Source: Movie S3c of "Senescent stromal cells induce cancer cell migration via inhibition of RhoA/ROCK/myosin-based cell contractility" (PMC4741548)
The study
The authors collect serum-free medium conditioned by human fibroblasts made senescent with bleomycin (Sen CM), put it on cultured T47D human breast cancer cells, and test how it affects cell shape, cytoskeleton, traction forces and movement, using drugs against microtubules, actin and the Rho pathway.

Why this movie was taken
It belongs to a set comparing single cells in Sen CM, fresh medium, Sen CM plus nocodazole (0.5 µg/ml, depolymerises microtubules) and Sen CM plus taxol (stabilises them). This one is most likely Sen CM plus nocodazole. One panel, one typical cell, phase contrast, no fluorescent marker. According to the methods, cells were in their medium for 24 h before filming with a 10x objective, one frame every 15 min for 36 h; the clock is printed in hours. No scale bar is visible in the frames shown.

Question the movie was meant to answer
How do the shape and position of a T47D cell behave over 36 h in this condition?

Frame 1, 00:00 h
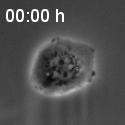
A single T47D cell, a luminal epithelial breast cancer cell cut off from its usual cell-cell contacts, sits spread on the substrate and must set its shape with its own cytoskeleton. Actin polymerisation pushes out flat lamellae, actomyosin under Rho control pulls inward against adhesions, and microtubules carry cargo, support long extensions and help keep one side as the front. Factors secreted by senescent fibroblasts may shift this balance, and the experiment asks whether elongation and movement depend on microtubules. If nocodazole is present, as is likely but not confirmed, microtubule loss should also free GEF-H1 to activate RhoA and raise contractility, as known from other cells.

At the start the cell is attached and compact, with a rounded, slightly angular outline and no long processes. Its body is thick and phase-dense on one side, while a thinner, paler lamella fans out on the other, ending in corners with small dark spots that are possibly adhesion sites or folded membrane. Dark round bodies in the centre are probably nucleoli, and granules and vesicles crowd the nucleus on the lamella side. The cell is therefore mildly asymmetric, but one frame cannot show whether it is moving. It has already had 24 h in its medium, so this is an adapted state, not an onset.

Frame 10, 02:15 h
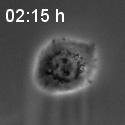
The cell keeps its actin edge busy without turning that activity into travel or elongation. Small dark tufts appear around much of the perimeter and mostly vanish within one or a few 15-min frames, including at the thick side around 00:30–00:45. Such short lives suit membrane ruffles or small protrusions that actin pushes out and the cortex pulls back, so most of these spots are less likely to be stable adhesion sites.

One site behaves differently. The upper lamella corner is blunt at 00:30–01:00, then a tuft projects from it at 01:30 and is still there at 02:00. By 02:15 the projection has subsided but the corner stays pointed and phase-dense, so this protrusion may have left a firmer grip behind.

Because the other tufts are scattered and none grows into a lasting process, the cell has no sustained front; its outline barely shifts. Loss of microtubule guidance with raised Rho contractility would fit, but so would a naturally sluggish epithelial cell.

Inside, the nucleus becomes clearer, with dark probable nucleoli ringed by organelles, and granules remain on the lamella side. Slight flattening or refocusing could explain this, but the cell's internal asymmetry persists.

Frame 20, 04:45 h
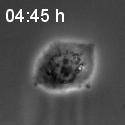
The cell trades its rounded outline for a slightly polarised, lemon-like one, probably because its actomyosin cortex is pulling between a few firmly held points. A second corner begins to form on the thick side around 02:45–03:00, opposite the lamella corner, and is sharp from about 04:00. The flank between them on the thick side straightens over the same hours, as expected of a contractile edge strung between adhesions.

Both corners last far longer than most tufts, so they are probably anchored, and the lamella corner keeps the point it gained after the tuft at 01:30–02:00. A tuft near the lower lamella margin keeps to roughly one place, fading by 04:00 and reappearing by 04:45, which suggests a favoured protrusion site.

The nucleus stays put and neither corner lengthens into a process, so the cell gains a weak axis, its length about 1.3 times its width, without migrating. Strong contractility with little microtubule support would fit, but phase contrast cannot show either.

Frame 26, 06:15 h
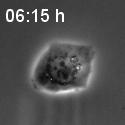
The cell reshapes itself from a lemon into a blunt polygon, probably by changing which edge sites are anchored while its actomyosin cortex pulls the edges between them straight. Its outlined area is by now about a tenth smaller than at the start, which fits net contraction. The lower lamella margin, where a tuft had recurred, loses that tuft by 05:00 and carries an angular corner from about 05:30. The flank from there to the upper lamella corner straightens and by 06:15 bows slightly inward. This fits a favoured protrusion site maturing into an adhesion, though adhesions are not visible here.

Another vertex sharpens at the top of the thick side by 05:45–06:15, with a brief tuft there at 06:00. Meanwhile the thick-side corner becomes blunter and the upper lamella corner slightly so, so the weak axis noted earlier was not a lasting polarity.

Granules beside the nucleus regroup into rounded clusters but stay mostly on the lamella side. The cell remains in place without a sustained front, consistent with contractility outweighing directed protrusion, but not proof of microtubule loss.

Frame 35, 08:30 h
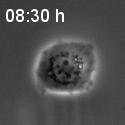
The cell gives up its polygon and returns to a rounder outline, probably because edge anchors turn over faster than any one of them can organise a front. By 07:00 the inward-bowed lamella flank has filled out as actin pushes the edge forward. A shallow notch reappears there by 08:00, so the edge is still alternating between protrusion and pull. The lower lamella corner is already blunter by 06:30, so the adhesion I proposed there was short-lived rather than mature. The upper lamella corner holds until about 08:00, then softens.

Tufts keep switching sites: both lower corners at 07:00, the top edge at 07:30, the lower thick-side corner at 08:00 and the lower lamella margin at 08:30. This scattered activity again leaves no leading edge.

The very dark patch on the thick side fades by 07:30, and organelles form a more even ring around the nucleus, suggesting that cell thickness is evening out. Bright granules stay on the lamella side. The slight displacement is partly field drift, so migration is negligible. Weak microtubule guidance fits but remains unproven.

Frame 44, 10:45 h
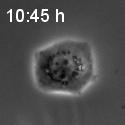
The cell tightens back into a polygon, this time a rough hexagon, probably because new edge sites grip the substrate and the actomyosin cortex pulls the edge straight between them. Tufts mark several of these sites first: one at the upper thick-side corner at 10:00 precedes the sharp vertex seen there at 10:45, and tufts along the lower lamella side at 10:30 precede two vertices joined by a straight flank. This revives the idea that some protrusions seed anchors, though adhesions are not visible.

Other protrusions fail: a stalked one rising from the top edge at 09:00 is gone by 09:15, so actin can push outward locally but does not sustain a process. With vertices all around, opposing pulls probably balance and no front wins.

The nucleus stays central and the bright granules remain beside it on the lamella side, while the surrounding organelles separate into clumps. The cell therefore reshapes without migrating; weak microtubule support fits, but so does ordinary epithelial immobility.

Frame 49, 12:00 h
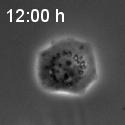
The cell now pushes its edge out sideways along the perimeter instead of extending a front. A tuft forms at the top edge at 11:00, where the outline becomes a vertex by 11:30. The small dark tip then shifts along the straight flank toward the upper thick-side corner at 11:45 and 12:00. Behind it the margin bulges into a smooth, pale lamella, and the taut flank shortens. This looks like actin-driven protrusion spreading laterally along the edge, probably as neighbouring stretches of cortex yield in turn. New tufts at adjacent sites could look the same at 15-min sampling.

Not every vertex is transient: the two bounding the lower lamella flank last the whole interval, with the edge between them still taut, consistent with firmer adhesion there. A tuft at the lower thick-side corner at 11:15 fails within a frame.

Beside the nucleus, the granules on the lamella side resolve into a chain of ring-like vesicles, perhaps partly through focus. The nucleus stays central and most displacement is field drift, so protrusion still yields no migration.

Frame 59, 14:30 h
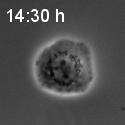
The cell relaxes from its hexagon back to a rounder outline, as actin probably fills out the edges that actomyosin had held straight. By 12:30 the sideways-spreading lamella has swallowed the last taut stretch below the top edge, and by about 13:15 the vertices bounding the lower lamella flank are blunt. The outlined area peaks around 12:45, about 15% above its 06:00 low, and the cell is almost circular, so this is real spreading rather than a simple exchange of corners.

One rim structure outlasts these shape changes. A dark spot stays inside the margin where the upper thick-side tuft stood at 10:00 and slides gradually down the thick side, while separate tufts outside it at 12:45–13:15 come and go. The spot may be a residual grip site or folded membrane; it has not yet formed a sharp vertex. A tuft at the bottom edge, first seen at 12:15, is gone by 13:15.

By 14:00 the newly filled upper flank dents inward again and is still notched at 14:30, so gain there is partly reversed. The nucleus turns in place: since 10:45 the thick-side nucleolus has swung toward the bottom and the bottom one toward the lamella side. The cell still does not migrate.

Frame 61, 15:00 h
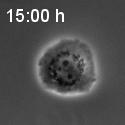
The cell starts pulling its edge back into corners and straight sides, probably because actomyosin tension is again being held at a few grip points. The notch in the upper thick-side flank spreads into a nearly straight edge by 14:45 and stays that way at 15:00, ending at a blunt vertex on the thick-side margin. The dark spot that slid down from the upper thick-side corner sits at that vertex, about five hours after the tuft that preceded it, so a lasting rim structure may be holding this end of the flank.

On the opposite side, a spot at the lower lamella corner sharpens into a small outward tuft by 15:00, and the lamella flank above it is fairly straight. The upper lamella corner meanwhile softens, so corners are again being exchanged.

Vesicles beside the nucleus draw into a tighter clump, though focus may contribute. The nucleus and outline shift together toward the lamella side, but background debris leaves the field as expected from drift, so this is not evidence of migration.

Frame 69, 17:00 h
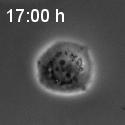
The cell holds one contractile side while protrusion and rim structures move along the other. The upper thick-side flank first fills out slightly at 15:15, then is pulled straight from about 16:00 and remains nearly so at 17:00. It ends at the thick-side vertex, whose dark spot has barely moved in this interval and can be followed back to about 10:00, so this is probably one of the better-anchored points, with actomyosin tension strung from it.

The tuft at the lower lamella corner shrinks after 15:15, and the lamella side rounds by 16:00. A dark spot continues from that corner and slides in small steps toward the bottom edge, reaching a sharp corner by 17:00. Its stepwise path favours one rim structure moving along the perimeter over new ones forming next door. The upper lamella corner, recently soft, also regains a small peak by 17:00.

The nucleus goes on turning in place: its nucleoli have swung about 35–40° since 10:45. The vesicles beside it reopen into rings, perhaps partly through focus. Nucleus and outline shift together while debris enters with the drifting field, so there is still no migration or elongation.

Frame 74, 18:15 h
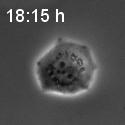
The cell tightens into an angular, roughly six-cornered polygon, as it did around 10:45, probably because new grip points let its actomyosin cortex pull more of the perimeter straight. At the lower thick-side corner, a tuft juts beyond the margin at 17:30 and is still present at 18:00. By 18:15 it has shrunk away but leaves a sharp vertex, and the bottom edge beside it bows inward. This is one of the clearer cases of a protrusion apparently seeding an anchor, though adhesions remain unseen.

A second tuft appears at the top edge by 18:00 and projects further at 18:15. The flank from it to the thick-side vertex becomes sharper and straighter, as if strung between the two. That vertex keeps its dark spot, traceable for about eight hours, and both lamella corners persist, while the lamella margin between them gains a slight point.

The nucleus stays central: tension is spread around the cell, without elongation or migration.

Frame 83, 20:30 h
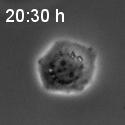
The cell keeps its thick side anchored while actin pushes out mainly at the upper lamella corner. The point on the lamella margin juts out as a tuft at 18:30, but by 19:00 the margin there is a smooth arc, so this protrusion left no lasting anchor. From 19:30 the upper lamella corner broadens outward behind a small tuft. By 20:30 it is a wider pale shoulder, the cell's most advanced edge, though too modest to call a front.

The thick-side vertex has now lasted nearly six hours and its dark spot over ten, and the flank above it stays straight. That flank remains taut after the top tuft disappears and after a tuft interrupts it at 18:30, so the tuft was probably not what held its upper end. Another tuft, below the vertex at 19:30, vanishes within a frame.

Opposite the shoulder, a tuft juts from the bottom lamella-side corner at 20:15 and is gone by 20:30, leaving the edge there slightly drawn in. A bright granule, perhaps a vesicle, persists beside the nucleus on the thick side. The nucleus barely moves, so local gain still produces neither elongation nor travel.

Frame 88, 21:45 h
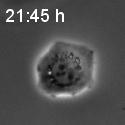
The cell converts its recent lamella gain into tension: the broad upper lamella shoulder draws down to a sharp corner by 20:45. By 21:15 the margin below it is an almost straight flank ending at a vertex lower on the lamella side. Actomyosin is probably straightening the new edge between two grip points, so the shoulder did not become a front.

The thick-side vertex, held for about seven hours, then weakens. At 21:30 it becomes blunt and its dark spot spreads and shifts slightly along the margin toward the bottom, more than the nucleus does. The lower thick-side margin rounds outward by 21:45, as expected if a slipping or remodelled anchor lowers local tension and lets actin fill the edge. The flank above stays fairly straight, so the release is partial.

The bottom lamella-side corner also shifts toward the thick side. The nucleus stays central, its displacement being small and partly drift, so the cell again redistributes its anchors without elongating or clearly migrating.

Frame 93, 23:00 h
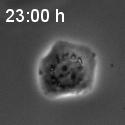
The cell deepens its pull on the upper thick-side flank while renewing its corners elsewhere. That flank is nearly straight at 22:00, then dents inward by 22:15–22:30 and stays concave to 23:00, probably because actomyosin tension rises there or the edge loses grip between two holding points. The bend at its lower end now lies above the thick-side dark spot. The spot slips further toward the bottom by 23:00, so it no longer clearly marks the flank's end, and my earlier reading of it as the anchor is weakened.

On the lamella side, actin rounds out the lower margin by 22:15, and a tuft marks its corner at 22:30. The tuft is gone by 22:45, but the corner remains, with a straighter bottom edge running from it; this again fits a protrusion seeding an anchor. A spot at the top vertex at 22:00 soon fades, while the vertex persists.

The nucleus shifts only slightly and reversibly, so the cell exchanges grip points without elongating or migrating.

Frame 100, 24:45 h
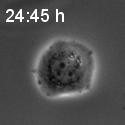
The cell relaxes the flank it had been pulling hardest and rounds up on the thick side. The upper thick-side flank stays concave until 23:30, is mostly filled out by 24:00 with a brief tuft at its edge, and bulges smoothly outward by 24:45. Actin probably advanced there as contractile tension fell or a holding point let go. A tuft at the top vertex at 23:30 is gone by 24:00, and that vertex has blunted by 24:45, so this tuft seeded no anchor.

The thick-side dark spot slides further toward the bottom while the nucleus barely moves. It may be a ruffle or material carried along the cortex, which weakens the anchor reading further. By 24:45 a new tuft projects above it. The bottom edge stays taut, and the upper lamella corner keeps its dark spot throughout.

Three probable nucleoli stand out from 24:00 within an evener organelle ring, perhaps because the cell flattens, though focus may contribute. Local gain again gives no elongation or clear migration.

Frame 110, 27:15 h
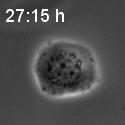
The cell briefly tightens again, then lets actin fill out two opposite parts of its edge. The tuft on the thick-side margin projects furthest at 25:00, and the upper thick-side flank, just rounded, is pulled almost straight down to it in the same frame. The tuft then shrinks but a vertex stays until about 26:00, another case of a protrusion apparently seeding a temporary anchor. From 26:00 the flank bends outward around a small dark spot, and by 27:15 it is a smooth bulge, probably because protrusion outpaced actomyosin tension there.

On the lamella side, the margin is straight between two sharp corners at 26:00. A tuft projects from the lower corner at 26:45, and by 27:15 the margin there is a broad, rounded shoulder. This protrusion therefore leads to local spreading, whereas a top-edge tuft at 26:45 is gone by 27:15. The long-lived upper lamella corner also softens, while its dark spot slides toward the bottom, as the thick-side spot does; such spots are poor markers of fixed anchors.

The cell becomes slightly oval, but its nucleus barely moves relative to stationary debris, so this is redistribution without migration.

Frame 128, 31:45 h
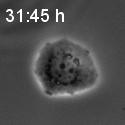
The cell returns to a polygon, probably because actomyosin tension is again held at a few grip points. By 28:00 the broad lower lamella shoulder has narrowed to a sharp corner with a straight flank above it. At 28:45 that flank bows inward while a tuft projects from the corner. The tuft fades by 29:15, another juts there at 29:30, and the corner has blunted by 31:00, so this favoured site founds no process. A small tuft at the top edge around 31:00–31:15 precedes the peak between two straight flanks at 31:45, suggesting another protrusion seeding an anchor.

The upper lamella spot reverses, sliding toward the top, while a bottom-edge spot and the lower thick-side spot approach each other. These opposing paths argue against whole-cell rotation or one coherent cortical flow. The nucleus nevertheless turns further in place, its lamella-side nucleolus swinging upward by some 15–20°, so its torque is not simply that of the rim.

Organelles end as a darker crescent around the thick and bottom sides of the nucleus, restoring some internal asymmetry, unless focus contributes. The nucleus barely shifts position, so this asymmetry is still not turned into migration or elongation.

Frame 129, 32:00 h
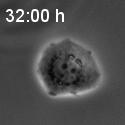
The cell holds its tense polygon over this single 15-min step, so its actomyosin cortex is probably still pulling between the same few grip points. The top peak persists between two straight flanks, which modestly supports the idea that the earlier tuft there seeded an anchor, although one more frame is a short test. On the lamella side, the lower corner, blunt since about 31:00, looks slightly more pointed, and the margin above it stays fairly straight. Local tension may be recovering there, but the change is barely larger than ordinary frame-to-frame variation.

The dark edge spots keep nearly the same order around the perimeter, and the organelle crescent still lies around the thick and bottom sides of the nucleus. Its persistence makes a momentary focus effect less likely. The outline and nucleus shift together toward the lamella side, the outline slightly more, while debris leaves the field on that side as drift would predict. This is therefore not evidence of migration.

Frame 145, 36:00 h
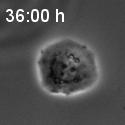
The cell lets its polygon soften into a compact, rounded outline, ending the 36 h record without elongation or migration. Actomyosin first dents the lower thick-side flank, most deeply around 33:15–33:30. By 36:00 actin has probably filled much of that flank as tension fell. The lower lamella corner is blunt by 33:15, so the slight sharpening at 32:00 was not a lasting recovery of tension.

At the bottom edge, a tuft projects by 34:00 at a site that already carried a dark spot, and it sits on a sharp vertex with pulled-in edges at 34:45. A small point remains there at 36:00, fitting a persistent rim structure becoming a temporary anchor. The upper thick-side spot slides down the margin until about 35:15, while the top peak persists but softens.

The nucleus shows almost no net shift, yet since 10:45 it has turned in place by roughly 50–70°, so forces still act on it. The organelle crescent remains, so internal asymmetry alone does not create a front. Contractility with weak microtubule guidance fits this static behaviour, but confirming a nocodazole effect needs the untreated Sen CM comparison.

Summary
A spread T47D cell sets its shape by balancing actin protrusion against actomyosin pull on grip points, while microtubules normally help stabilise a front and long processes. This cell kept its edge active for 36 h without building either. Small tufts, probably ruffles, appeared around the perimeter and mostly vanished within minutes to an hour or so. The outline was lemon-like by 04:45, polygonal and about a tenth smaller in area by 06:15, rounder by 08:30, hexagonal at 10:45, almost circular and spread at 13:00–15:00, angular at 18:15, rounder on the thick side by 24:45, slightly oval at 27:15, polygonal at 31:45, and a softened polygon at 36:00. Corners were probably temporary anchors with tensed cortex between them, but some rim structures lasted: one dark spot can be followed from about 10:00 to 30:00 as it slid from the upper thick side to near the bottom edge. Local gains, such as the lamella shoulder at 20:30, were soon pulled back. The nucleus stayed near the centre but turned in place. High contractility with weak microtubule guidance would explain the lack of a front, but neither was measured.

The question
This cell stays compact and in place, changing only the details of its outline. Its length is at most about 1.3 times its width (near 05:15), with no long process or lasting front. Its centre ends less than about a tenth of a cell diameter from its start, and debris seen intermittently from about 03:00 stays nearly stationary, so migration is negligible. In the companion movie assigned to Sen CM alone, the cell carries long processes and moves by about a body length; the one assigned to Sen CM plus taxol is elongated too, whereas the fresh-medium cell stays compact and still. If the file order is right, this cell resembles the fresh-medium cell and lacks the elongation of the Sen CM cell, as expected if nocodazole blocks that response. With one cell per condition, no label and no microtubule marker, this is suggestive, not proof.

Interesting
1. The nucleus turns by roughly 50–70° between 10:45 and 36:00 without moving away: the thick-side nucleolus swings to the bottom and the bottom one to the lamella side. Nuclear rotation is often credited to microtubule motors; under nocodazole, actomyosin drag or surviving microtubules would have to drive it. The turn is clear in two nucleolar pairs; its cause is a guess. Tubulin imaging with dynein or myosin inhibition would test it.

2. Some tufts precede lasting corners (01:30–02:15, 10:00–10:45, 17:30–18:15), whereas others fail. Dark rim spots can outlive the corners and slide toward the bottom along both sides of the cell. Protrusions may seed adhesions when they catch the substrate, but the sliding spots could be membrane folds instead. Confidence is moderate to low. Filming LifeAct and paxillin every few seconds, with traction mapping and ROCK inhibition, would test it. In MDA-MB-231 breast cancer cells nocodazole activates RhoA and shrinks cell area (PMC7399486), so raised contractility is plausible here.

3. The cell never rounds up or divides in 36 h, and its probable nucleoli stay visible, so it appears to remain in interphase. Nocodazole usually arrests cycling cells in mitosis. The fresh-medium cell shows no mitotic rounding in the frames sampled either, so slow cycling in serum-free medium is a likely reason. EdU, Ki67 and DNA staining would test it.

4. Vesicles stay clustered on the lamella side, shifting only some 25° around the nucleus. In other cells, nocodazole breaks the Golgi ribbon into separate stacks (PMC3605407), so residual microtubules or actin tethering may hold them. The persistence is clear, the vesicles' identity is not. Tubulin, Golgi and lysosome staining, plus nocodazole washout, would distinguish these.

